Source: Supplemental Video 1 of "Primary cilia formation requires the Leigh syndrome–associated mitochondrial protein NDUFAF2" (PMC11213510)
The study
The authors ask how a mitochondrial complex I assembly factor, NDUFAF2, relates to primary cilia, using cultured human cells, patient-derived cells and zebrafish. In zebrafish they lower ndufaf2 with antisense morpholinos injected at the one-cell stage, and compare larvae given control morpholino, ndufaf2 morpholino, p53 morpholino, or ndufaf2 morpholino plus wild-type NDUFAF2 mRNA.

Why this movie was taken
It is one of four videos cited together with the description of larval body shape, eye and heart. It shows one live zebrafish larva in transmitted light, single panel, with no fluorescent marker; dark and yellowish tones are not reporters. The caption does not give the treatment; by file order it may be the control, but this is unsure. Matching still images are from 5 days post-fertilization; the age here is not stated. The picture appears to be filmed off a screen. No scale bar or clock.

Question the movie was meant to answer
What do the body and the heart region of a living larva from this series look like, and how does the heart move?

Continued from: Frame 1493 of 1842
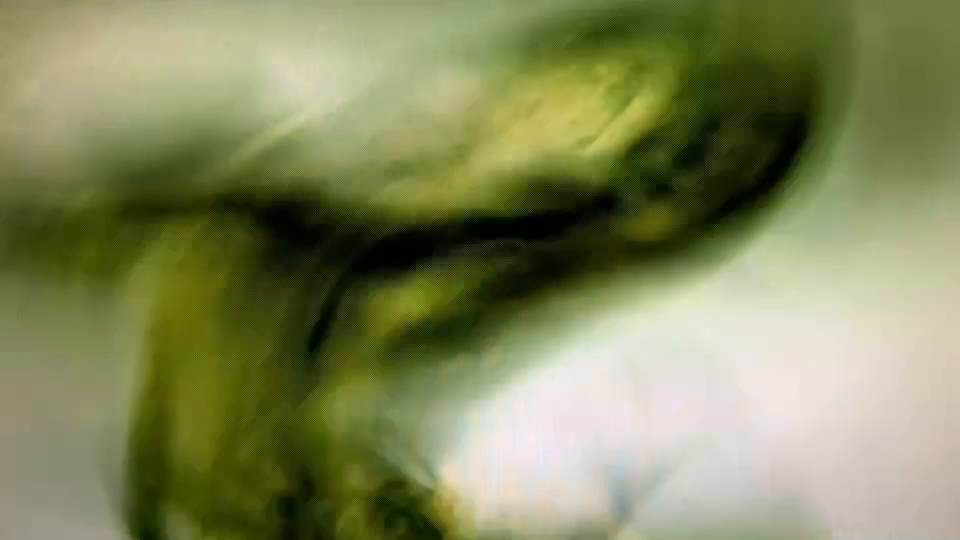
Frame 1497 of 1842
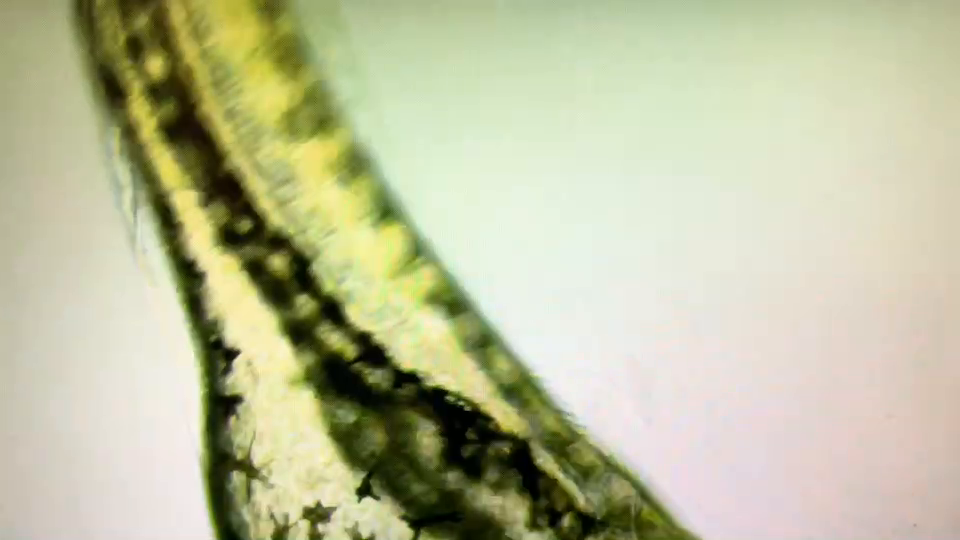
The larva's second bout ends here: within a few frames of the blurred, angled posture, the body is nearly sharp and extended, with only a slight doubling of the trunk edge left from the movement. Trunk muscle has probably relaxed on the contracted side, letting the springy notochord straighten the axis. The apparent right-angle junction has vanished, so it was a momentary posture or a blend of positions, not a kink.

A slight dip along the back remains. Swimming muscle bends a fish mainly from side to side, so this may be residual bend seen through an obliquely lying body, or simply the outline tapering behind the head.

Star-shaped melanophores still lie dispersed on the yolk, and denser rows follow the back and the gut region, resembling the usual larval stripes. Rounded paler tissue sits among the densest pigment, but I see no unmistakable gas-filled swim bladder. The head and heart are out of view.

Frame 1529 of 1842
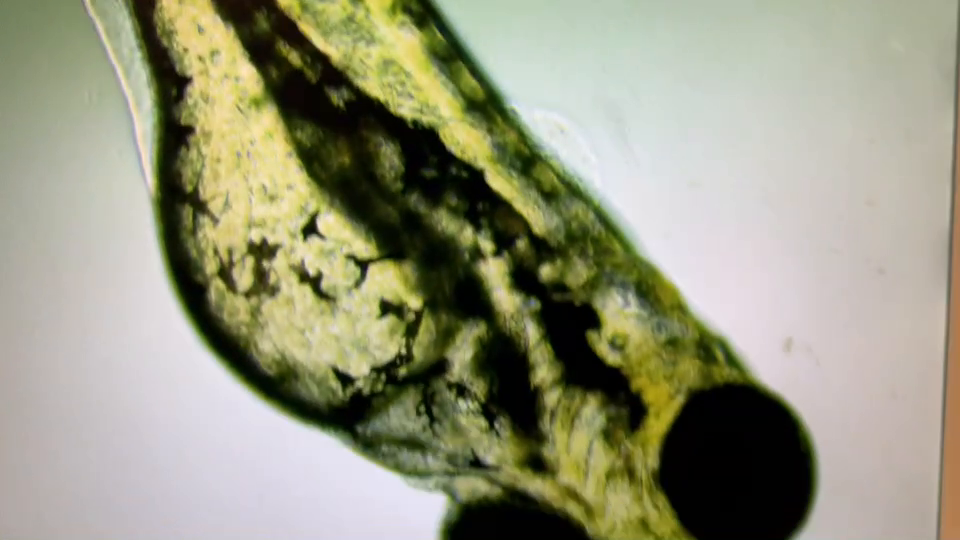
The larva is resting again after its second bout, with trunk, yolk and head keeping their relation while reframing brings the head back into view. The slight dip along the back barely changes once the body is still, so it is probably body outline and viewing angle more than a muscle bend still relaxing. Both eyes are now visible, so the body still lies obliquely.

A thin, clear, rounded flap stands off the flank behind the head and holds its position. It is probably a pectoral fin, extended again after the fold around frame 1333, and it makes no rhythmic stroke. As in the first bout, the fin that was folded before the movement is out after it.

The heart region is a translucent wedge between yolk and eyes, crossed by branched melanophores. Its ventral wall slopes from the yolk to the head without ballooning, again arguing against marked pericardial oedema. The wedge comes into view only late in this interval, so I cannot follow a beat yet.

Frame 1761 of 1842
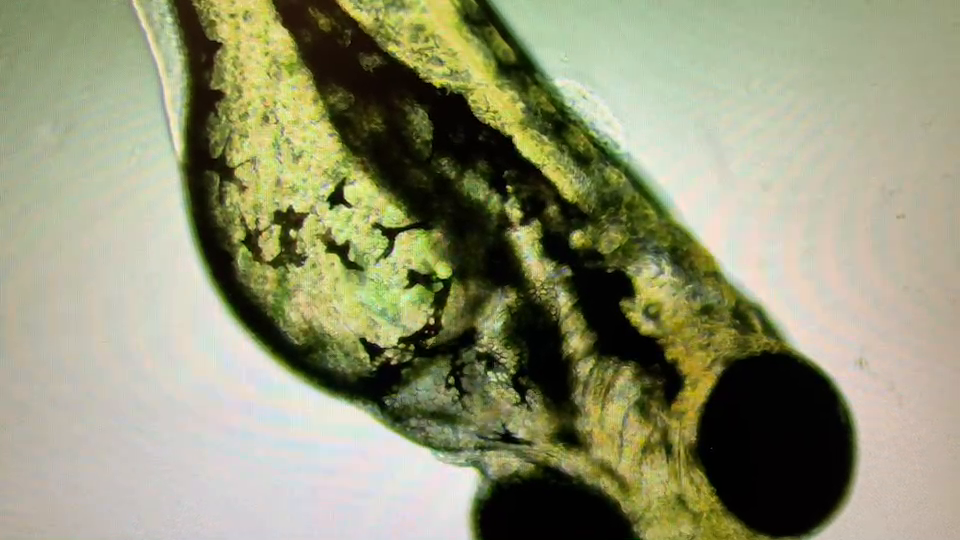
The larva stays at rest after its second bout, with no third movement, and its heart is again seen beating, at about 12.4 frames per cycle or some 18 beats once the view has settled. The trunk holds its line, both eyes keep their angle to the head, and the arch-like bands do not visibly pump. The slight dip along the back persists, which supports body outline and viewing angle over muscle still relaxing. The probable pectoral fin remains held off the flank without a visible stroke.

Individual yolk melanophores keep the same branches, so their melanosomes stay dispersed, and the yolk itself does not visibly shrink, as expected when nutrients are absorbed over hours to days. The shimmer crossing the yolk is interference from filming a screen, and should not be read as blood flow.

The heart moves in two neighbouring patches, one toward the head and one toward the yolk, beneath pigment cells that keep their spacing. The cycle is nearly the same as before both bouts, so neither bout left a lasting change in rate. The wedge stays compact with its ventral wall neither bulging nor sinking, so no pericardial fluid is visibly accumulating.

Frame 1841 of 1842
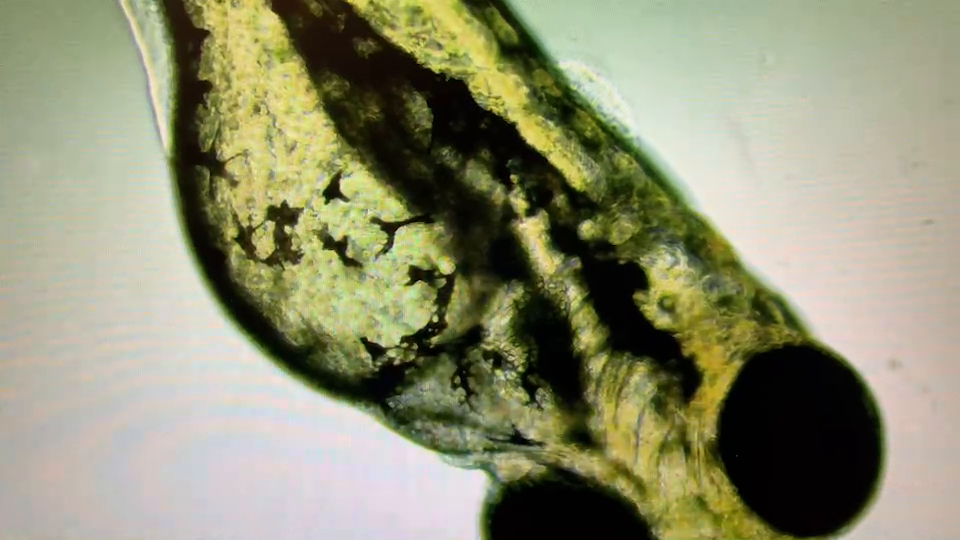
The larva ends the clip at rest, with no third bout, and its heart still beats about every 12.2 frames. Trunk, yolk, both eyes and arch-like bands keep their relation through a small drift in framing. The probable pectoral fin stays off the flank without a visible stroke, and the small round body taken for an otolith holds its place behind the eye. Posture is probably being kept passively by the stiff notochord, with the swimming muscles quiet between bouts.

The heart region keeps its compact wedge and its melanophores their spacing, so the pericardium again shows no marked swelling around the beating chambers. From first rest to last, the cycle has stayed between about 12.1 and 12.4 frames: a regular heartbeat with no pause in the stretches where the heart could be followed. Stroke volume and pumping strength stay unanswered, because the chamber walls are too veiled by pigment to measure.

Overall, the visible anatomy shows no fixed bend, gross eye defect or severe oedema, the heart is regular, and the two bouts show that the animal could move abruptly. That would suit a control, but a mild or rescued phenotype could look similar, so the treatment cannot be inferred.

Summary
This larva lives on yolk while a heart lying between yolk and head beats steadily. Tissue there moves rhythmically about every 12.2 frames before the first bout (frames 1–877, some 72 beats) and about every 12.4 frames after it (981–1469 and 1541–1841). A patch toward the head, probably the ventricle, and one beside the yolk, probably the atrium, take on the tint of blood in near alternation. The pericardial region never visibly swelled. The animal rested for most of the clip, its axis probably held straight by a stiff notochord with trunk muscles quiet. One pectoral fin, extended at first, folded at frames 581–585 and came out again at 881, as a first abrupt bout began. That bout curved the trunk (885), which straightened by 889. The fin folded again at 1329–1337. A second bout turned the body (1473–1477), bent it steeply (1485–1489) and ended in a nearly straight posture by 1497, after which the fin was out again. Brief one-sided muscle contraction explains the bends, although a nudge cannot be excluded. No jaw or gill pumping was visible, and yolk melanophores kept their branches. The movements argue against deep anaesthesia. Frame numbers are the only timing available.

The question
The movie answers most of this. Body and heart-region shape are clear in frames 1, 793, 1181 and 1841: a straight visible trunk, large pigmented eyes, bulky yolk, and a compact heart region without marked pericardial oedema. The curves near frames 885 and 1485–1493 are momentary, so they are not fixed axis defects. The tail is not fully assessed.

The heart beats regularly, in two alternating chambers, and keeps its pace across both bouts, apart from a lengthening of about one per cent. At an assumed 30 frames per second the rate would be about 145–147 beats per minute; control larvae of 5–7 days reached about 190 in one other study (PMC11413934), where conditions may have differed. I followed every fourth frame, so a cycle of about 6 frames, near 300 beats per minute, could look the same and would reverse the chamber order, but it would be unusually fast. Stroke volume and contraction strength are not measurable beneath the pigment. Treatment cannot be inferred.

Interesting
1. In stretches of the three companion videos, the heart region cycles about every 67, 15 and 13 frames (Supplemental Videos 2, 3 and 4), against about 12 here. The slowest heart belongs to the larva with a hugely swollen pericardium and a curved body. This animal's fast, regular heart and slim pericardium would suit a control. I am confident of the ranking if the clips share one frame rate, but treatments are unlabelled and each is one animal. Timed recordings at one temperature and age, several larvae per group, would test it.

2. The pectoral fin folded twice during rest, each time within about four to eight frames, and was out again with each bout. In other work, fins move first in slower startles and stay folded in the fastest ones (PMC3281131), so the first bout may not be a fast Mauthner-type escape. I am confident of the folds, less of what started the bouts. High-speed filming with controlled touch would test this.

3. The yolk is bulky and no inflated swim bladder is evident (frames 1, 1497), while the larva in Supplemental Video 4 has a visibly slimmer yolk. This animal may be younger than 5 days or developing slowly, or dense pigment may hide the bladder. Confidence is low to moderate. Yolk area and bladder inflation could be scored in age-matched siblings of all four groups.

